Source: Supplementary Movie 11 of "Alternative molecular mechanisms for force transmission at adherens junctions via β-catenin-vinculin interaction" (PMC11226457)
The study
The authors ask how mechanical force passes between epithelial cells at adherens junctions, and what α-catenin, β-catenin and vinculin each do there. They use MDCK (dog kidney epithelial) cells, either wild type or with α-catenin knocked down by shRNA, and express different vinculin constructs.

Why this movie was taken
It belongs to a wound-model assay comparing collective migration across conditions. Cells grow to confluence against a PDMS block; removing it leaves a free edge. The cells are α-catenin knockdown MDCK. The main text says they express vinculin T12, a constitutively active mutant; the movie legend says vinculin GFP, apparently repeated from the previous movie, so the construct is somewhat unsure. Left: transmitted-light image. Right: the same image with particle image velocimetry arrows, whose direction shows movement and whose length and rainbow colour show speed. Frames are 10 min apart; the printed clock runs from 00:00 to 15:40 h. A scale bar is drawn, length not given.

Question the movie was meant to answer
How do cells in the sheet move after the barrier is removed, in what directions, and how coordinated is the movement?

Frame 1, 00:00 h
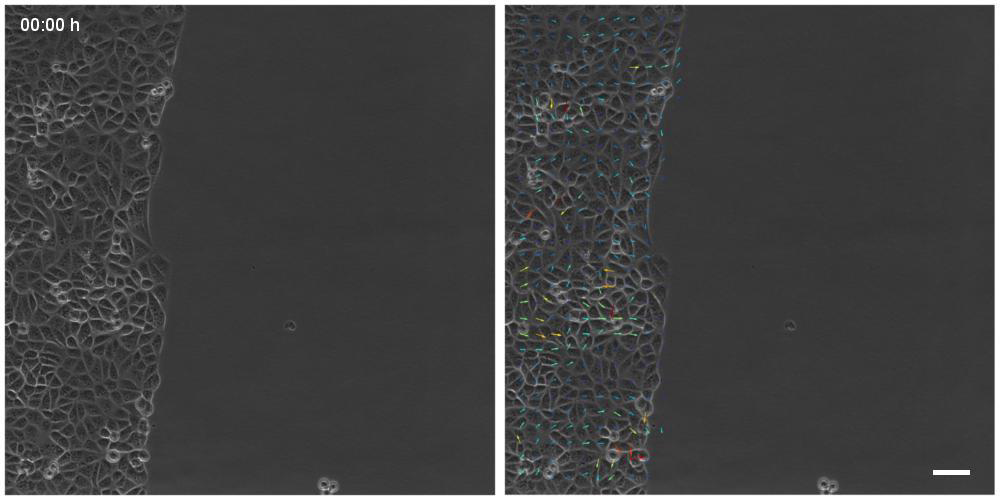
This MDCK sheet is a kidney epithelium that has just lost the PDMS block confining one side, so its border cells now face bare substrate. In such sheets, freed edge cells normally extend lamellipodia and pull on the cells behind them through adherens junctions, where E-cadherin binds β-catenin, β-catenin binds α-catenin, and α-catenin binds actin. Under tension α-catenin unfolds and recruits vinculin, which reinforces the actin link. Here α-catenin is knocked down, and the cells probably carry vinculin T12, whose weakened head–tail autoinhibition leaves it active. The experiment asks whether the sheet can still move as one without the usual linker. Vinculin also acts at focal adhesions, so any change in migration could involve substrate grip too.

For now the sheet has hardly responded at its border. Its cells are packed side by side with no obvious gaps, so contact persists despite the knockdown, although phase contrast cannot show whether junctions carry force. The margin is still nearly straight, as the block left it, with few clear protrusions. Inside, about two thirds of the cells already head within 60 degrees of outward and almost none inward, one patch most clearly, but slowly and with loosely matched directions, so alignment is only local. Isolated fast vectors often lie near rounded, phase-bright cells, which are probably dividing or loosely attached and may not represent sheet migration.

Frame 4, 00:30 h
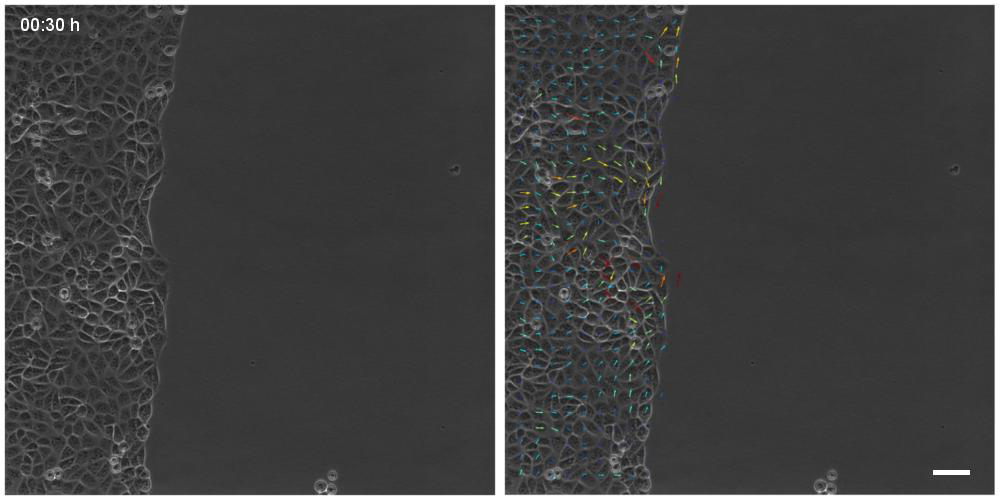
The sheet is still in the lag before migration: cells behind the margin have begun to move in larger groups, but the border has barely advanced. By 00:30 a stream several cells wide runs from the interior toward a shallow bay in the margin, while many cells nearer the edge on its far side move along the border instead. Neighbours therefore share direction over several cell widths, but the sheet does not yet move as one. The patch that drifted outward at the start did not keep its course, so these groupings seem to reorganise within tens of minutes, as in confluent epithelia before a free edge polarises them.

The bay keeps a smooth, curved rim between slightly bulging neighbours, perhaps because border cells hold a contractile actin cable there; unlabelled actin leaves this a guess. No leader cells or broad lamellipodia are clear. Cell packing stays continuous, so contacts withstand this shuffling despite the α-catenin knockdown, though whether active vinculin helps cannot be judged without controls.

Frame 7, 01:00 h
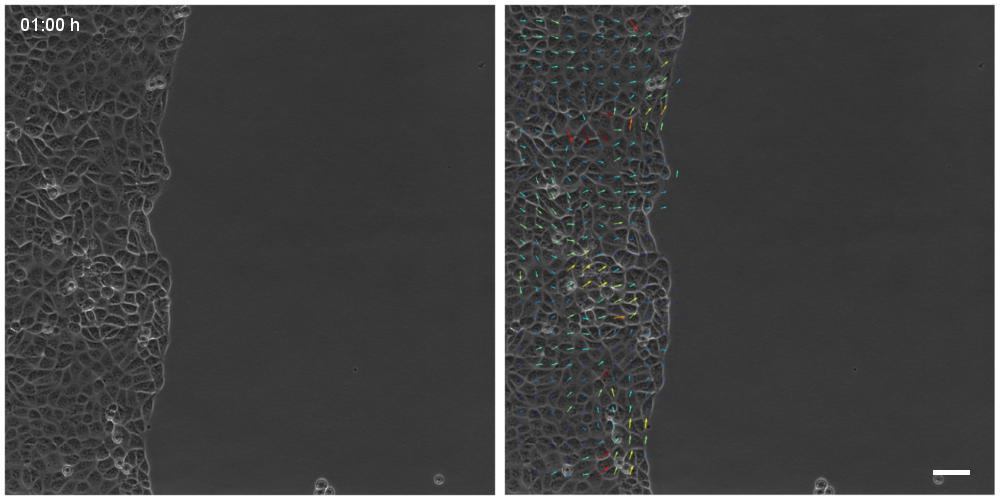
The sheet is aligning its slow outward drift, although the border still creeps only slightly, mostly around the middle of the margin. By 01:00 about four fifths of the moving cells head roughly outward, and a faster group moves obliquely outward behind the lower bulge. Coordination is therefore spreading inside the sheet before clear leader cells appear. The interior moves faster than the border, so cells are pressing up behind it; the cells may be relaxing from crowding, probably with some pull from the edge. The flow is still unstable: the stream toward the bay lost its speed and shared direction within about ten minutes. Cells near the lower border keep moving along it instead, so the free edge does not yet set a common direction.

At the bay's upper shoulder, a border cell rounded up and two small cells then occupied its place, probably a division. Its neighbours stayed packed around it, so contacts tolerate this remodelling. The bay remains recessed, with cells elongated along its rim, consistent with edge tension but not proof of an actin cable.

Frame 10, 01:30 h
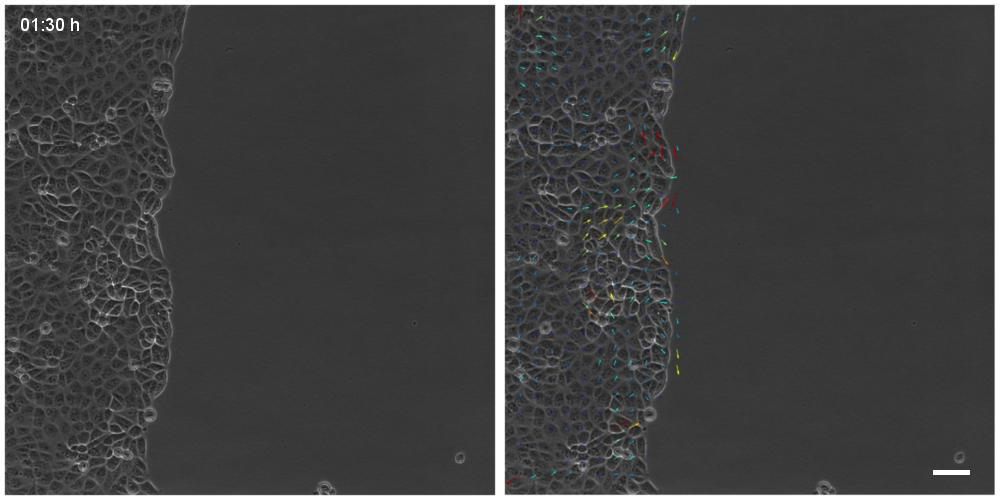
The sheet has slowed and loosened its early outward flow: by 01:30 most interior cells are slow and less well aligned, and the fastest directed motion is confined to small groups, although few cells head inward. The fast group behind the lower bulge lost its common direction, while cells behind the bay began flowing outward at 01:20, continuing obliquely in a smaller patch at 01:30. Strong coordination therefore still arises in short-lived local bursts, laid over a slow drift that keeps its outward sense.

The margin advances unevenly. The bay's upper shoulder has bulged slightly farther out, its border cells stretched along a smooth rim, while the notch below barely moved. Border tension or weak local traction could pin it. Several edge vectors run along the border, suggesting sliding or reshaping there, although tracking is least reliable at this boundary.

A border cell near the lower margin rounded up by 01:20, probably entering mitosis. The surrounding sheet remains continuous, with no clear leader cells.

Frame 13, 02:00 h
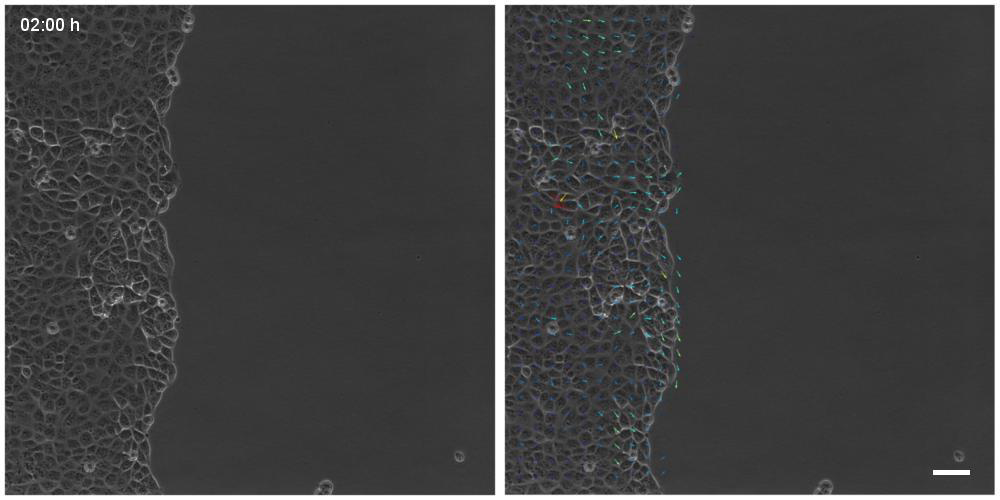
The sheet now holds outward motion for longer: the oblique stream behind the bay persists, strengthens around 01:50 as it reaches the border above the notch, and at 02:00 continues outward more slowly. This outlasts the earlier bursts. Cells several rows inside the uppermost margin also share outward motion, so separate groups are acquiring the same bias, while the deeper sheet drifts the same way more slowly and the lower border slides mainly along its own edge.

The bay is filling in. Its notch and the rim below have moved outward more than the neighbouring bulges, so any border tension or weak traction there did not pin it for long, as I suggested at 01:30. Border cells below the notch move mainly along the edge and slightly outward, perhaps because opposing pulls reshape the rim. A faint, thin fringe at the upper bulge may be an early lamellipodium.

The rounded lower-border cell has given way to smaller, flatter cells, probably after division. No gaps open, so contacts withstand this flow.

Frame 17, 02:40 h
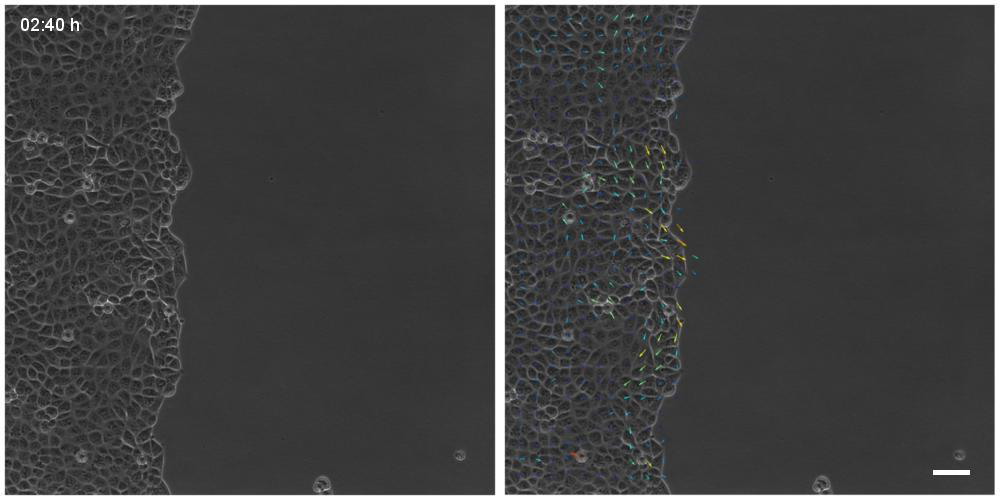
The sheet has moved from relaxing its border to protruding from it. The former bay has become an outward bulge: a broad, flat border cell below the notch now spreads onto the substrate with an angular front, and the upper bulge carries a wider thin fringe, strengthening my earlier guess of a lamellipodium. Lamellipodia are normally built by Arp2/3-driven actin under Rac, though neither is labelled here. The notch between them lags.

The new bulge and the lowest border gained most ground, and deep cells kept drifting outward more slowly. Flow seems to swell at 02:20 and shrink at 02:40, but the whole image, including a cell alone on the bare substrate, jumps by about as far as deep cells travel in 10 min, so that change is not cell behaviour. The protruding cells may be pulling followers, but the continuing deep motion suggests that crowding also contributes.

Coordination remains regional: cells behind the lower bulge slide along the border and, at 02:40, turn obliquely back into the sheet, a turn the image jump exaggerates. The sheet stays continuous, so the knockdown cells maintain contact as neighbours move in different directions.

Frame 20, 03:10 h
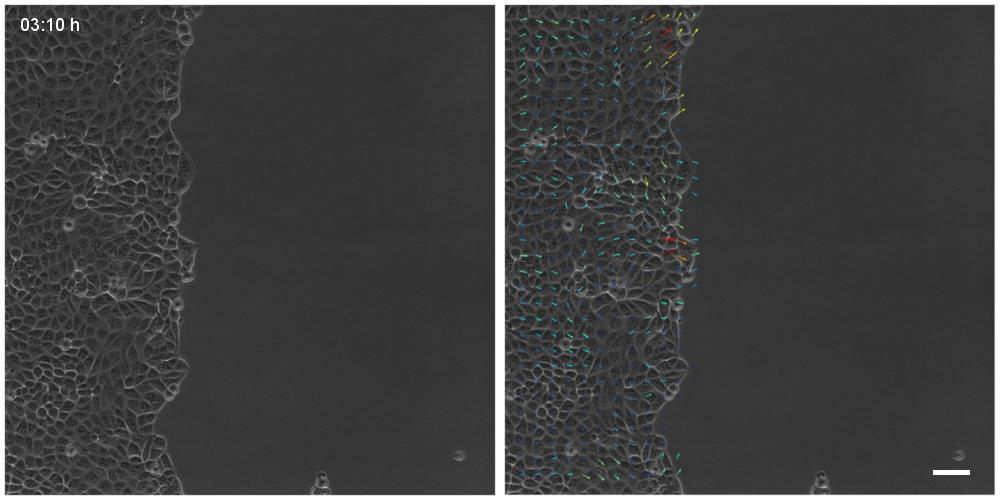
The sheet is pushing out separate multicellular bulges while its interior keeps a steady, slow outward drift. The middle bulge now ends in an angular front, and a second group nearer the lower margin has spread into a fan-shaped protrusion; the recess below it lags. The lowest border, beyond the recess, is gaining ground as fast as the middle bulge. Cells behind the middle bulge have lengthened toward the border, as expected if edge cells pull on followers, although crowding or their own crawling could align them too.

Interior flow appears strong at 02:50 and 03:10 and weak at 03:00, but the isolated cell on the bare substrate jumps outward and back in the same frames. It has no lasting drift, yet its jumps account for the apparent pulses: relative to it, deep cells move outward at nearly the same pace throughout. Speed instead varies between places, with the middle and lowest groups leading and the group between them hardly advancing.

Several border cells have rounded up, perhaps for mitosis, making nearby fast vectors less trustworthy. The sheet remains continuous, so knockdown cells keep enough adhesion to elongate together, though vinculin's contribution remains untested here.

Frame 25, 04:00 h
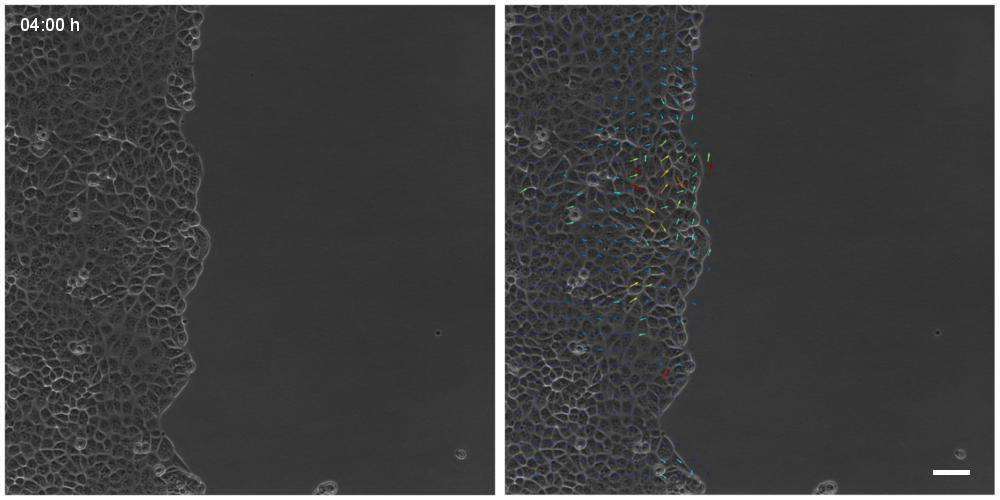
The sheet now moves fastest in a band behind the border, while the interior continues its slower outward drift. From about 03:30 a stream several cells wide gathers behind the upper bulge and keeps flowing outward, first turning partly along the border by 03:50. At 04:00 fast vectors also lie farther inside than the front of this stream. Local traction passed through contacts, crowding relief or rearrangement among the elongated cells there could all produce this.

The middle bulge lost its angular tip: its border cells rounded up around 03:30, probably for division, and the front is now broad, with a thin, lamellipodium-like rim. The notch above has largely filled, merging the two bulges. Farther down, the recess lags between advancing groups, its sides drawn nearly straight, suggesting tension along the edge. The uppermost, upper and lowest groups gain two to four times as much ground as the recess. The sheet stays continuous, so the knockdown cells remain attached, but the strongest flow is still regional.

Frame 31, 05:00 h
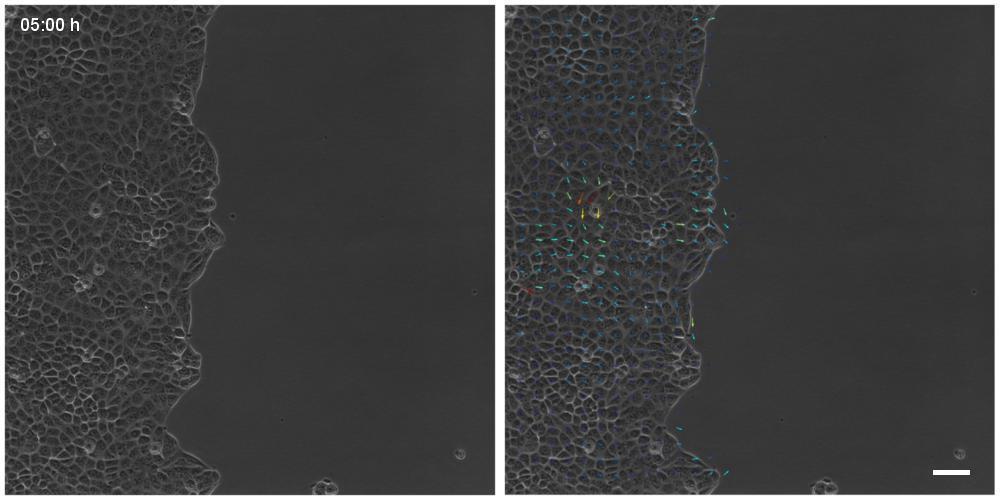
The sheet keeps many rows of cells moving outward behind an advancing border. Through this hour cells a few rows back travel almost as fast as those near the margin, and the deep rows move at roughly half the margin's speed, so the motion reaches well beyond the edge cells. The apparent lull at 04:40 and sudden sheet-wide start at 04:50 are not real: the isolated cell on the substrate jumps in step with them. A steady flow with a shallow gradient fits traction passed inward through contacts, but crowded cells spreading into the freed space would look similar. Fast, divergent vectors around a rounded interior cell are less trustworthy.

The margin has gained ground most at the lowest fan and the upper bulge. The middle bulge regained a pointed front around 04:40, with cells stretched along its lower flank, perhaps an emerging leader. Rounded cells along the uppermost border have flattened into a smoother, advancing rim. The group below the middle bulge and the lower recess still lag. No gaps open, so adhesion survives the knockdown.

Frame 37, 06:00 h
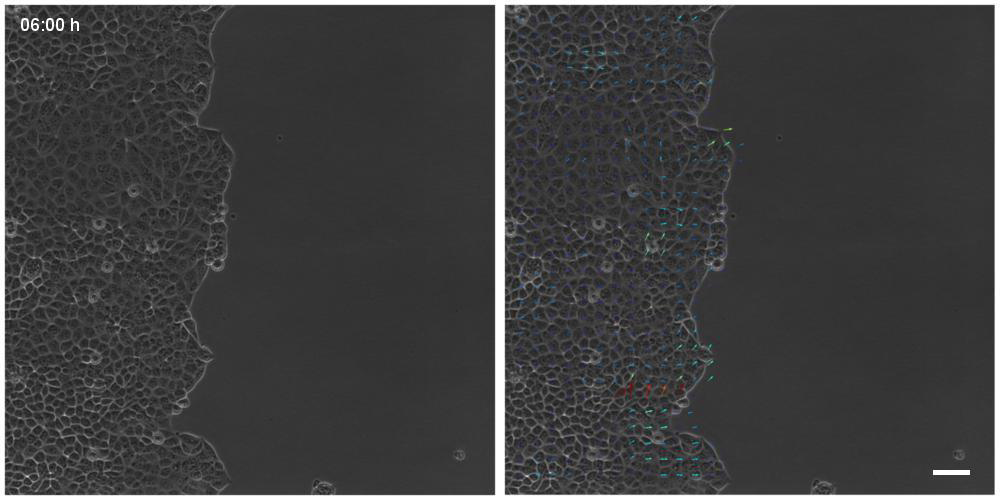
The sheet advances along nearly its whole border in this hour, while the cells leading each group keep changing. Deep cells continue their slow outward drift. Between 05:10 and 05:30 fast motion was strongest in the lowest bulge, which spread into a broad, rounded fan. The middle bulge's pointed front was lost as cells there rounded up, leaving phase-bright cells along its rim, so the leader I suggested at 05:00 did not persist. A cell that rounds normally gives up much of its spread contact with the substrate, so it may stop pulling. The next group down sharpened into a point by 05:40, and by 06:00 cells behind it moved obliquely outward; the one very fast row there disagrees with its neighbours and may be mistracking. The upper bulge gained an angular shoulder, probably through new lamellipodial spreading.

Some interior cells stayed rounded for the whole hour, long for mitosis, so some may be extruding or loosely attached. The recess is still the rearmost part of the border but moves too. The sheet remains continuous: knockdown cells hold together while front positions change hands.

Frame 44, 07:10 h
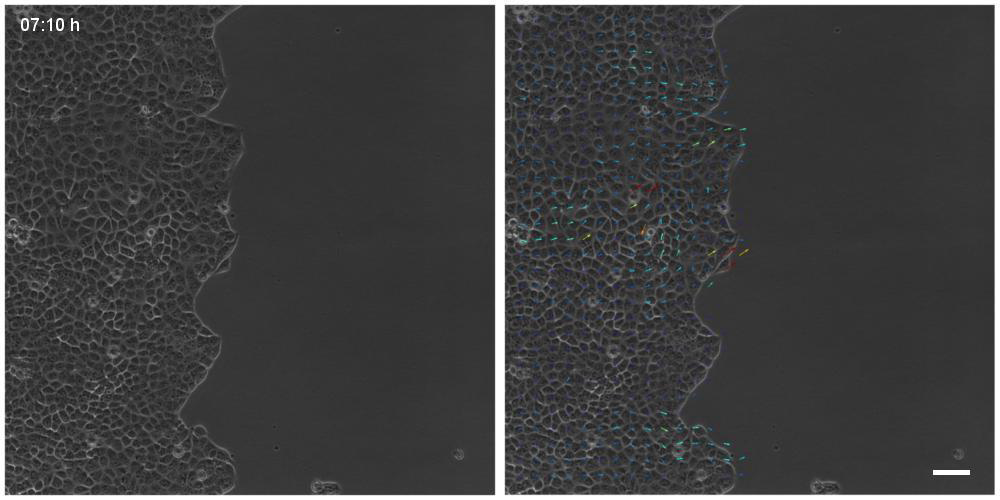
The sheet slows at its border and redirects cells along it. The margin gains ground at roughly two thirds of the previous hour's rate, nearly alike in most groups. From about 06:20 a column of cells several rows wide, lying just behind the middle and upper bulges, streams along the margin toward the upper bulge rather than toward the free space, and it is still doing so at 07:10. Neighbouring rows share this course for almost an hour, the longest-lived coordinated flow so far. The upper bulge may be drawing these cells in, or pressure behind the rounded middle border may deflect them. The general lull before 07:10 and the outward start of distant groups at 07:10 coincide with jumps of the whole image, so they need no biological cause.

The rounded cells along the middle bulge have largely flattened, probably after division, and it regained a pointed front. The very fast vectors on its lower flank probably mix spreading with mistracking.

The border is now scalloped: smooth concave arcs join advancing points, consistent with edge tension, perhaps from actin cables. The lower recess advanced least along with the middle bulge. No gaps opened.

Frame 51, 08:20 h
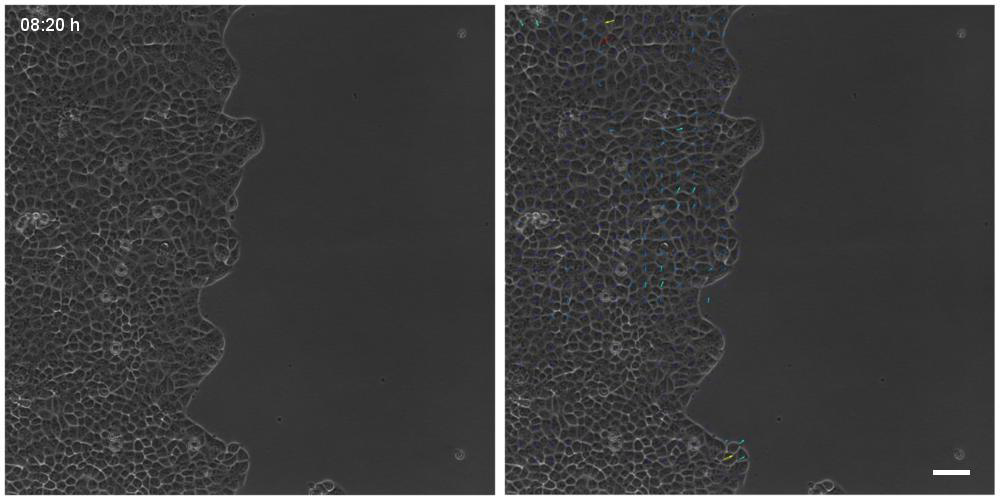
The sheet now feeds one bulge preferentially: cells behind the middle bulge keep streaming along the border into the upper bulge, then turn outward. This is the same stream that formed around 06:20, and it runs through every frame of this interval, gaining an outward component from about 08:00. Cells in the upper bulge move outward from 07:30 onward. Followers were therefore converging here before the bulge became a clear finger. In other MDCK sheets, traction and stress rise in follower cells before a leader emerges from the border (PMC6110746), and this order would fit, although crowding could also push cells this way.

The upper bulge gained most ground, forming a blunt finger with a broad, lamellipodium-like rim. The middle bulge's regained point collapsed by about 07:30 into a blunt front with rounded cells, so protrusion there again proved short-lived. In the lowest fan, a border cell rounded up around 07:40 and probably divided as the fan crept forward. The recess above it barely advanced. The knockdown sheet stays continuous, and its cells coordinate over many cell widths for about two hours, though only in this region.

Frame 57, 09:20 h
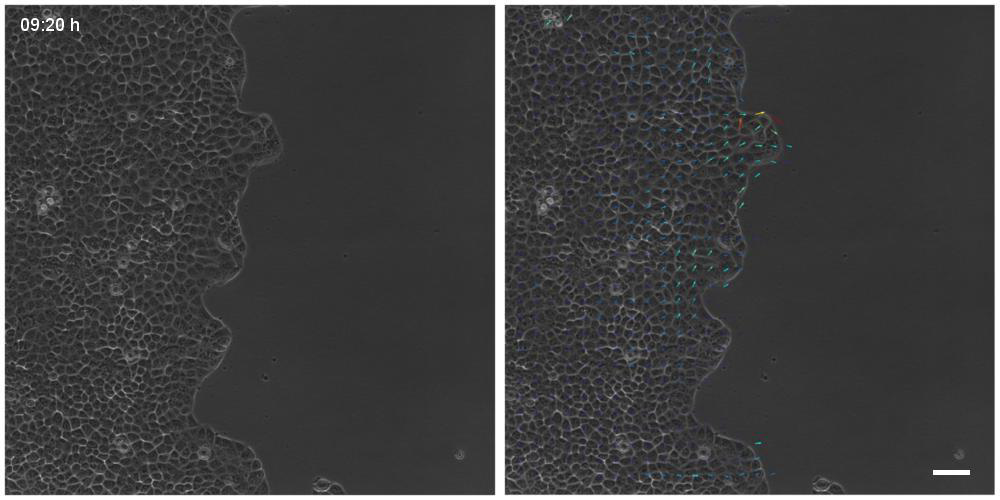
The sheet is turning its favoured bulge into a multicellular finger, with followers moving steadily behind it. From 08:30 to 09:20 the finger's tip gained about twice as much ground as the middle groups, and cells behind the middle bulge kept flowing obliquely outward toward it. The apparent lull around 09:00 is a jump of the whole image: relative to the fixed cell on the substrate, the interior keeps moving outward at a slow, even rate. The deep rows shift by only about half a cell width over this interval, so most of the sheet's growth in area comes from cells near the border.

The finger now has a distinct neck and broad, spread cells at its front. By about 08:50 one flat cell with a visible nucleus and a widening thin rim sits at the tip, a candidate leader. A cell beside it appears to be rounding at 09:20, so the fastest vectors there are doubtful. The lowest fan surged at 08:30–08:40 as its border cells respread.

The lower recess advanced slightly, its sharp corner relaxing into an arc, as edge tension could produce. No gaps opened: knockdown cells still coordinate regionally while staying attached.

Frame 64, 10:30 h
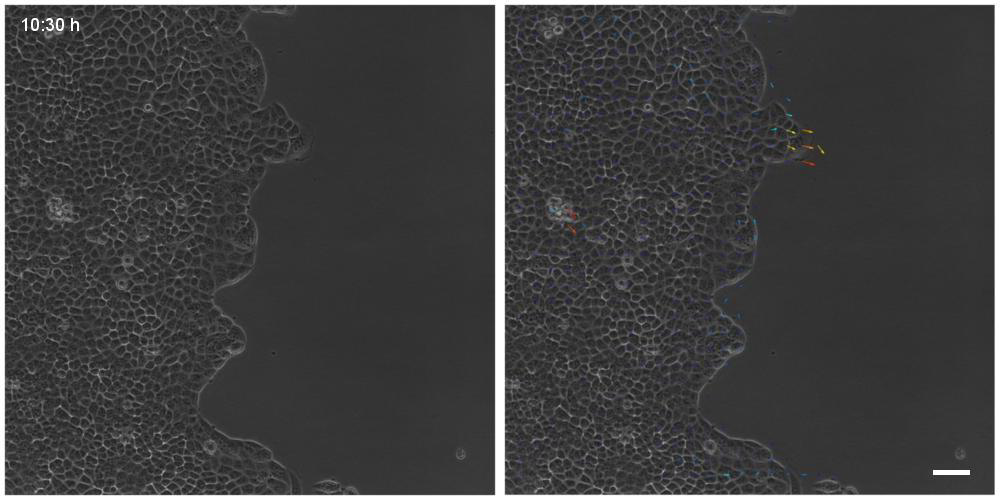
The finger now pulls ahead behind a single flat cell, and its followers move with it in a graded way. Speed falls smoothly from the tip, through the neck, to the deep rows, which creep at roughly a tenth of the tip's pace. The interior seems to stop at 10:30 only because the whole image jumped backward then; relative to the fixed cell on the substrate, its outward creep did not pause. Traction passed back through contacts would give such a gradient, although each row could also crawl less the farther it is from free space.

Rounded cells beside the tip became small flat ones by 09:40, probably after division, while the flat tip cell kept its place. From 10:30 it spread a much wider lamellipodium-like skirt, turning the finger into a tapered wedge. In other MDCK sheets a large lamellipodium at the edge marks leader cells (PMC6110746), so this cell is a strong candidate.

The uppermost border bulged outward beside the finger, and another finger entered above it from outside the field, so the wave-like margin extends beyond what we see. The lowest fan also advanced, while the recess hardly moved. No gaps opened, so the knockdown cells' adhesion withstands this uneven advance.

